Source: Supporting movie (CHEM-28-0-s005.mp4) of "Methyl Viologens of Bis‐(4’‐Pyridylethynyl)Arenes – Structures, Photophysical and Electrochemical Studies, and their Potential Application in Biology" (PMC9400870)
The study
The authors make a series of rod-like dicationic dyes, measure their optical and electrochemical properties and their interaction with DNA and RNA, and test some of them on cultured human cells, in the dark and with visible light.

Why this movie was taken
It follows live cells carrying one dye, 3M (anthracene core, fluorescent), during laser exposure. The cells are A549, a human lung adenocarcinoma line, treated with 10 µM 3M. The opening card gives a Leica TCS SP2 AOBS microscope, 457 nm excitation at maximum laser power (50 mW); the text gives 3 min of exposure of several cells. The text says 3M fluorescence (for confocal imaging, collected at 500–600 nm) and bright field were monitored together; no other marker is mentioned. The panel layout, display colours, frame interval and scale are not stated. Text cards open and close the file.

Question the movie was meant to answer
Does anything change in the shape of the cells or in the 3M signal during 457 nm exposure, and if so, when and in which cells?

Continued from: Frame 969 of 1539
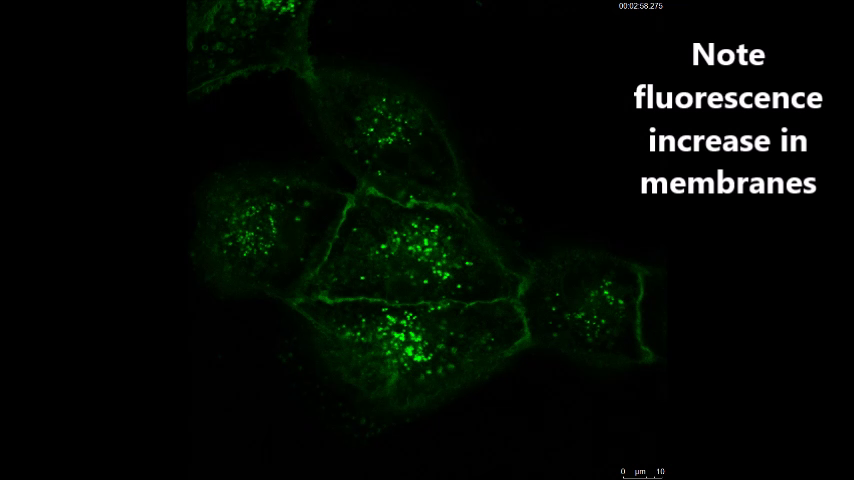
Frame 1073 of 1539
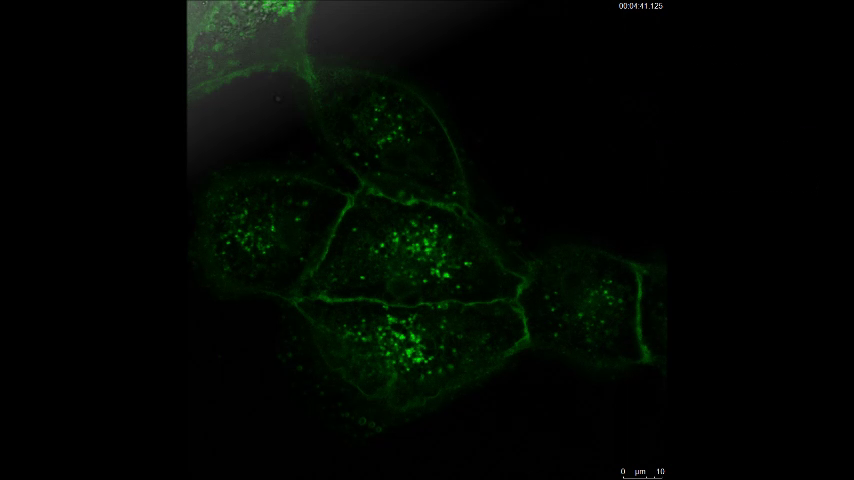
The A549 cells now swell while 3M redistributes more slowly. Between 2 min 58 s and 4 min 41 s on the clock, the vesicle spots dim by about 20 to 45% and spread apart, most clearly in the left cell, while the upper cell's outer edge becomes a smoother, better-defined arc. This matches the loosening cytoplasm seen in bright field at the same clock times, and probably reflects water entering as ion control fails.

Borders stay continuous and stand out more as the spots fade, but most around the central pair slowly lose signal. The right-hand cell's far border gains another quarter, a late rise. Faint signal beyond it suggests contact with a neighbour. Small rings at the spread margins of the lower and upper central cells enlarge to about 2 µm and are probably blebs outlined by dye in their membranes.

The nuclei no longer stay dark. Faint signal that began to build earlier now makes most of them about as bright as the nearby cytoplasm, and the left and upper central nuclei show as dim ovals. Some 3M probably enters late, when barriers fail, and may bind nucleic acid there, though haze from above and below would add to it. The level remains far below the vesicles and borders. The brighter corner cell comes from another view wiping in.

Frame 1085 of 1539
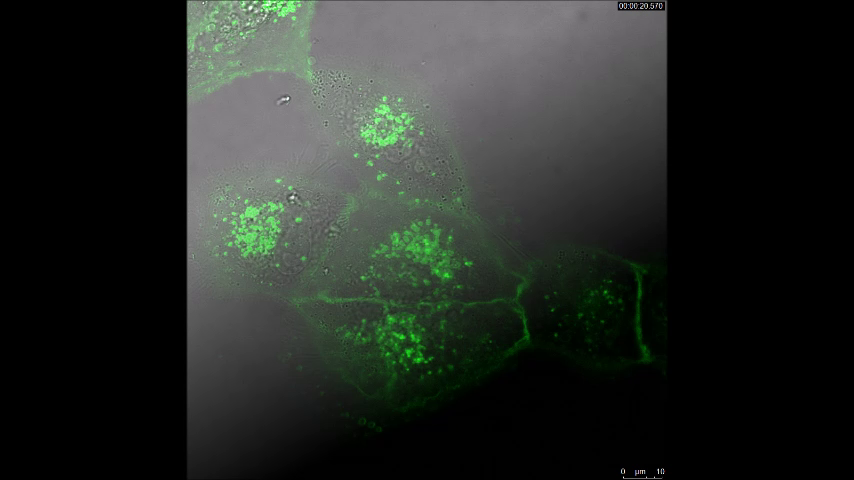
The A549 cells have not pulled 3M back into their vesicles. This is a cut to an early overlay of fluorescence and bright field, with the clock at about 20 s; the late view, last read near 4 min 50 s, still fills the remaining part of the field.

The overlay places 3M inside the cells. Compact vesicle clusters lie beside the visible nucleus of the left cell, which is unlabelled at this early time, and dark granules at the upper cell's outer tip also lack dye. Seen at the same moment, this restores my tentative claim that those granules are a separate type, probably lipid droplets. The fine peripheral lines carry no obvious signal either, so 3M does not visibly mark them.

The left cell's contact with the central pair appears here as a broad, faint, ridged band, probably overlapping thin edges, whereas late it was a sharp bright line. That strengthens the possibility that swelling steepens contacts and helps sharpen borders, alongside dye transfer.

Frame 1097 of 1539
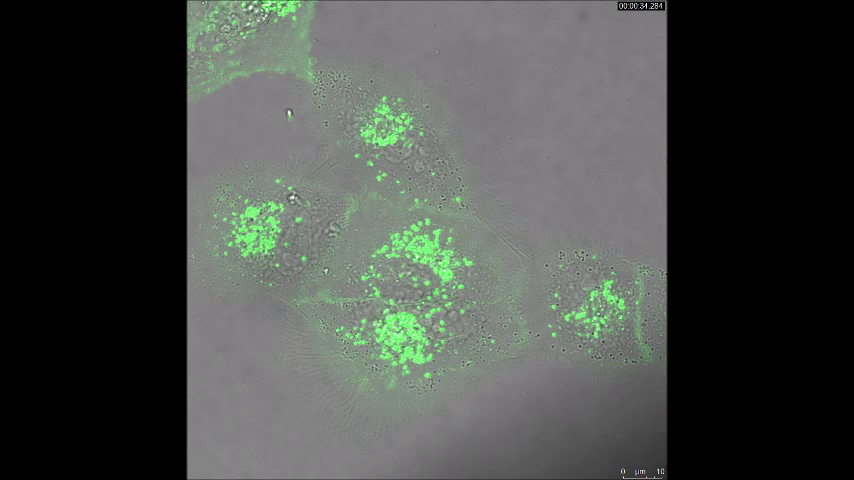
The A549 cells show no visible injury between 20 and 34 s on the clock: in the left and upper cells, already uncovered, dye clusters, nuclei and margins keep their form. The strengthening spots and fading borders of the central pair and right-hand cell are the late view giving way to this early one.

The overlay now places 3M in those cells too. It fills crowded vesicles beside the central pair's unlabelled nuclei, while dark granules toward the right-hand cell's edges mostly lack signal. This extends the evidence for two organelle types, the unlabelled ones probably lipid droplets. The fibres fanning from the lower central cell carry no obvious dye.

The pair's right edge is broad and faint here but was narrow and bright late, so contact steepening may add to dye transfer there as well. Dark granules beyond the right-hand cell's far border support a neighbouring cell there; that border is already visible, though some late image may linger.

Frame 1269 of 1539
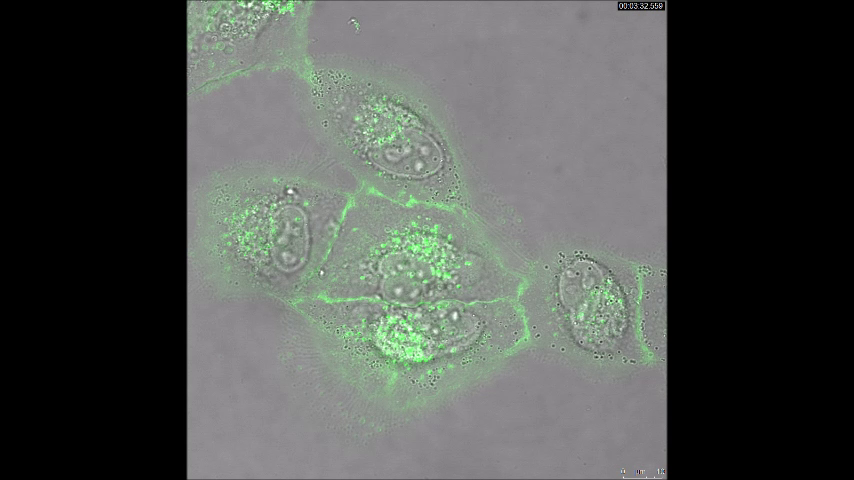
The 3M-loaded A549 cells dim in their vesicles, brighten at their borders and swell over the same period. The overlay replays the same cells, so it times these events together but is not an independent repeat. Borders around the central pair are visibly stronger by 1 min 29 s on the clock, while most vesicle spots are still bright; by 2 min 3 s several nuclei and nucleoli are sharper, the central bleb is rising, and the right-hand cell's nuclear outline is appearing. By 2 min 24 s an oval rim encloses that cell's nucleus and vesicles, about half a minute behind the pair, while outlying granules keep their places, as if its body domes upward on an attached base.

Border gain therefore starts with the first nuclear sharpening and before the large blebs, which favours an early membrane change, through dye transfer or brighter membrane-bound dye. The left cell's contact with the pair makes the same point: its dye signal reached a plateau by about 2 min 40 s, whereas bright field alone showed it as a sharp line only from about 3 min 40 s. Steepening at that contact probably came mostly later.

The upper central cell's clear bulge lies inside the bright border, so it rises over the cell's own lamella. The upper cell's tip granules still lack obvious dye; faint nuclear signal cannot be judged against bright field.

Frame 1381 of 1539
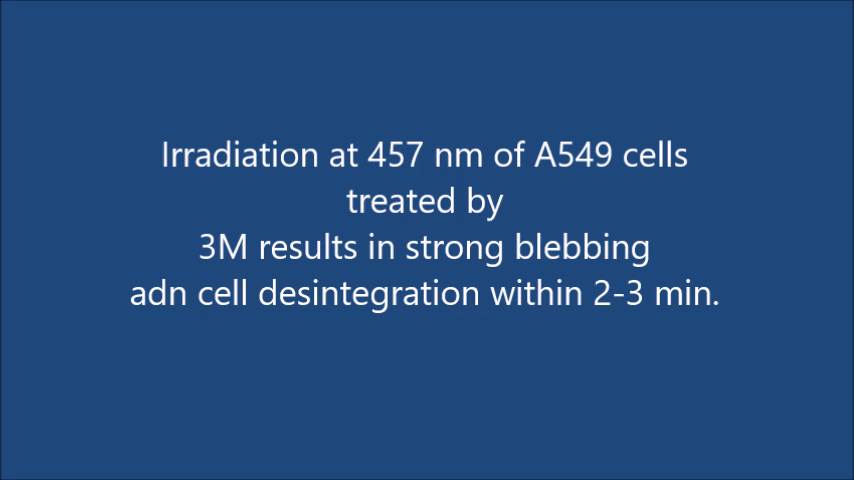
The 3M-loaded A549 cells stay swollen but in one piece from 3 min 33 s to about 4 min 48 s on the clock, when the closing card covers them. Dye-bearing borders remain continuous, vesicle signal fades by a further 15 to 30%, and nuclei keep their outlines and nucleoli. The overlay shows no strong nuclear staining, but the fluorescence view of the same minutes showed a faint rise there. The right-hand cell's rim around its nucleus and vesicles grows less regular, probably as water continues to loosen the cytoplasm, while nearby outlying granules largely hold their places.

The card reports strong blebbing and cell disintegration within 2–3 min. The recordings support dye-dependent blebbing from about 1 min 45 s, followed by swelling, but I see no cell break apart. If "disintegration" means loss of internal order or of barrier function, it remains plausible, since membranes can leak while keeping their shape. Deciding whether these cells are already dead would need a membrane-impermeant dye or longer follow-up; the MTT loss after lamp exposure suggests lasting harm but comes from a separate experiment.

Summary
Dye-free A549 cells stay flat and attached under the light until about 3 min 25 s, with intact borders and moving granules. Cells loaded with 10 µM 3M begin spread and flat, with most dye in round vesicles beside dark nuclei, probably endolysosomes. Excited 3M probably oxidises nearby lipids and proteins. Vesicle signal is already falling at about 41 s, and borders around the central pair brighten about 1.8 to 2.8 times between about 1 min 10 s and 2 min 38 s. Nuclear envelopes and nucleoli sharpen from about 1 min 15 s. From about 1 min 43 s the central pair bulges and clear blebs appear, as expected if water enters and membrane lifts off the actin cortex. The right-hand cell domes about half a minute later, swelling becomes general, and small dye-outlined blebs dot the spread margins. Nuclei, dark at first, gain a faint signal. At about 4 min 48 s the cells remain swollen but attached, with unfragmented nuclei. The MTT chart shows dose-dependent loss of metabolic signal in a separate lamp experiment, but only at 10 µM.

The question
The movie answers this clearly for whether and when, and partly for cause. Shape and 3M signal both change: vesicles dim from 41 s or earlier and have lost about half to two thirds of their signal by 2 min 38 s, as borders brighten (frames 829–949, nearly steady in 969). The central pair blebs from about 1 min 43 s, the upper and right-hand cells dome by about 2 min 30 s (frames 557–689), and the left cell loosens by 4 min 48 s (frames 693–805). The overlay (frames 1097–1269) times both changes together. Untreated cells do not change (frames 417–533), so 3M is probably required. The control was scanned at higher zoom, which at equal power would mean about 1.8 times more light per area. However, it is one denser field, its laser settings are unstated, and no loaded, unlit cells are filmed. Blebbing is visible; disintegration is not.

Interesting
1. 3M brightens most strongly at contacts around the central pair, but the upper and lower central cells' free margins also roughly double, so the gain is not special to contacts (frames 829–969). It starts with the first nuclear sharpening and before the large blebs, and it appears in a band about 4 µm wide, so narrowing of steepening contacts is unlikely to explain it all. Dye could move from vesicles, or membrane dye could become brighter. I am sure of the pattern, unsure of the cause. Z-stacks with an independent membrane dye, and photoactivating light confined to vesicles, would separate these.

2. As vesicles lose dye, nuclei lose their early darkness: by 4 min 41 s most are about as bright as nearby cytoplasm, and two show as dim ovals (frame 1073). Freed dye may reach nuclei as barriers fail and bind nucleic acid, or swollen cytoplasm above and below may add haze. Vesicle membranes may still be the first target. Moderate confidence in the rise, low in its cause. Lysosomal markers, a galectin-3 leakage reporter, z-stacks and fluorescence lifetime imaging would test it.

3. The right-hand cell has sparser dye vesicles and domes about half a minute after the pair, so local dye load may set the timing. Low confidence: one field, and the upper cell formed no early bleb despite a bright cluster. Many cells, calibrated dye measurements, an impermeant dye and antioxidants would test this, and show whether swelling means membrane rupture.

